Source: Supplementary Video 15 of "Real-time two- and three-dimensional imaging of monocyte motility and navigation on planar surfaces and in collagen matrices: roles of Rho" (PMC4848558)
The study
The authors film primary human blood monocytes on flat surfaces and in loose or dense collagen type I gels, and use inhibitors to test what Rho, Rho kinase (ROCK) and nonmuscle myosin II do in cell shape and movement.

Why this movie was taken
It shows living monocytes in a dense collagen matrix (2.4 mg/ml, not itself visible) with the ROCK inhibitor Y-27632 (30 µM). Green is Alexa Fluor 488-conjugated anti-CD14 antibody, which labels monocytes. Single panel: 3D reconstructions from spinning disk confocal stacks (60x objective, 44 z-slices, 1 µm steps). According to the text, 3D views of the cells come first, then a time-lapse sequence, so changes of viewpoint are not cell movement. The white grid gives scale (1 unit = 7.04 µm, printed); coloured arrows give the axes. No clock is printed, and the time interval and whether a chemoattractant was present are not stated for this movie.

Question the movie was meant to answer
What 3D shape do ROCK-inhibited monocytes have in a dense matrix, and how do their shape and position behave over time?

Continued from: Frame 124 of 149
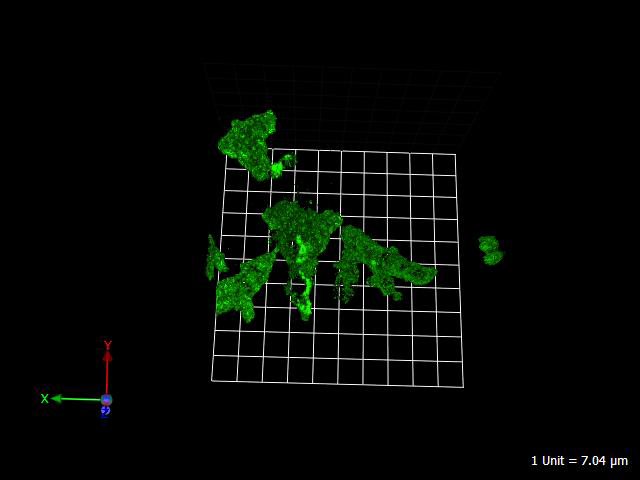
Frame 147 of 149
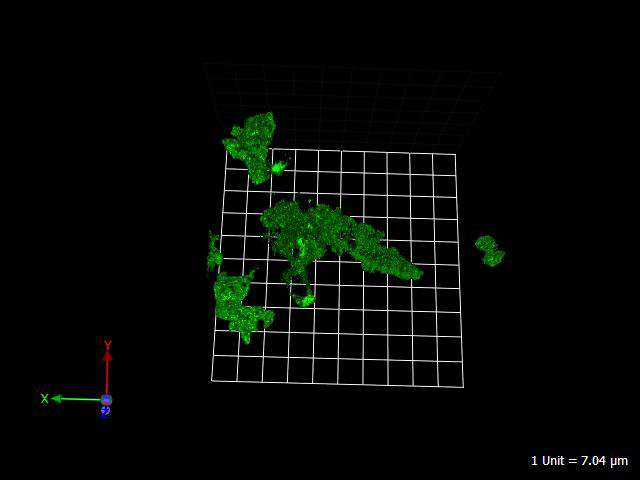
Under ROCK inhibition the deep monocyte can still withdraw its rear. Its taper at first still points at the near body, then pulls back about 7 µm, thinning to a short remnant, and only late does the cell push new lobes about 6 µm outward. Retraction before this late advance suggests residual contraction, cortical tension or adhesion release, though myosin activity is not measured. The side of the volume still cuts the cell, so earlier advances there would be missed.

The long-armed monocyte loses both side lobes early and becomes a spindle again, while its outer end withdraws about 3 µm. A broad labelled bridge now joins its inner end to the near body. Either that end has extended back over its neighbour, or the near body's process has thickened along it; the two surfaces merge without a visible border. The former front therefore retreats, but an exchange of front and rear is only a possibility.

The near body stays in place while its cut lobe reopens into a loop and shortens by about 3 µm, so the earlier narrow strands were transient. The far neighbour only reshapes and the isolated monocyte stays small, while the cell at the grid edge dwindles further at the side of the volume. These ROCK-inhibited cells remodel actively, and their net displacement is very uneven: one crosses much of the volume while others stay put. Linking either behaviour to the drug would require matched untreated cells.

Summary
Blood monocytes squeeze through collagen by pushing actin-driven protrusions into gaps, while Rho–ROCK–myosin II contraction is known to help round the body and retract the rear. Here Y-27632 blocks ROCK, and anti-CD14 shows only the cell surface. No clock is printed, so times are frames. From frames 1 to 49 the view of one time point tilts to edge-on and back, then holds still until frame 77. The cells, held at different depths, are mostly elongated or lobed, and several are cut by the top or sides of the imaged volume. Thirteen further time points follow from frame 78. The long-armed monocyte stretches from about 24 µm to about 36 µm (by 84–101, with its front advancing and falling back), shortens to about 26 µm with two side lobes (by 124), then becomes a spindle again, joined in projection to the near body (by 147). The deep monocyte probably passes beneath the near body (78–101), emerges as a separate cell roughly 30 µm from its start (by 124), then withdraws about 7 µm of its rear taper (by 147). The monocyte at the grid edge dwindles to about a quarter of its visible area, probably leaving the volume. The near body, far neighbour and isolated cell remain near their starting places.

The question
The movie answers this partly. Most ROCK-inhibited monocytes here are irregular, with thick arms and blunt lobes reaching different depths (frames 1, 16, 33 and 45). The isolated cell is small, but it lies at the side of the volume and may be cut. Over time, cells repeatedly extend and withdraw processes (78–147), so retraction persists to some degree under the drug. One cell travels far, one probably leaves the volume, and the others change shape more than position. Untreated monocytes in the same gel density (Supplementary Videos 13 and 14) are also elongated and branched; the one in Video 13 reaches about 25–28 µm and crosses out of its field. Shape alone therefore does not show a drug effect, and with so few cells, no stated interval and no visible collagen, neither does movement.

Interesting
First, the long-armed monocyte's front advances in bursts, falls back about 5 µm at 90, and retreats by 124–147 while a bridge forms between its other end and the near body. This could mean unstable polarity. I am sure of the retreat, but not that the rear became a new front, since the neighbour may have made the bridge, nor of a drug effect. Labelling cells in different colours, with actin and myosin reporters and with and without Y-27632, would test it.

Second, the deep monocyte travels while its neighbours stay put. I am fairly confident of its identity: it leaves its first position as a similarly bright cell appears low in the gel on the other side. Local pore size, closeness to the chamber floor, monocyte subset or incomplete ROCK inhibition could explain its mobility. In monocyte-derived dendritic cells, Y-27632 blocks migration in porous fibrillar collagen but not in dense gelled collagen (PMC5936769), so matrix architecture may matter. Imaging collagen by reflection, staining for CD16 and phosphorylated myosin light chain, and tracking many cells would separate these explanations.

Third, the near body's cut lobe narrows at 101 to strands ending in a CD14-rich knob, then reopens to a loop by 130–141 as it shortens. The reopening favours a hollow-looking lobe crossing the stack limit over a lasting adherent tail. Taller stacks with a cytoplasmic dye would show whether the process is continuous.

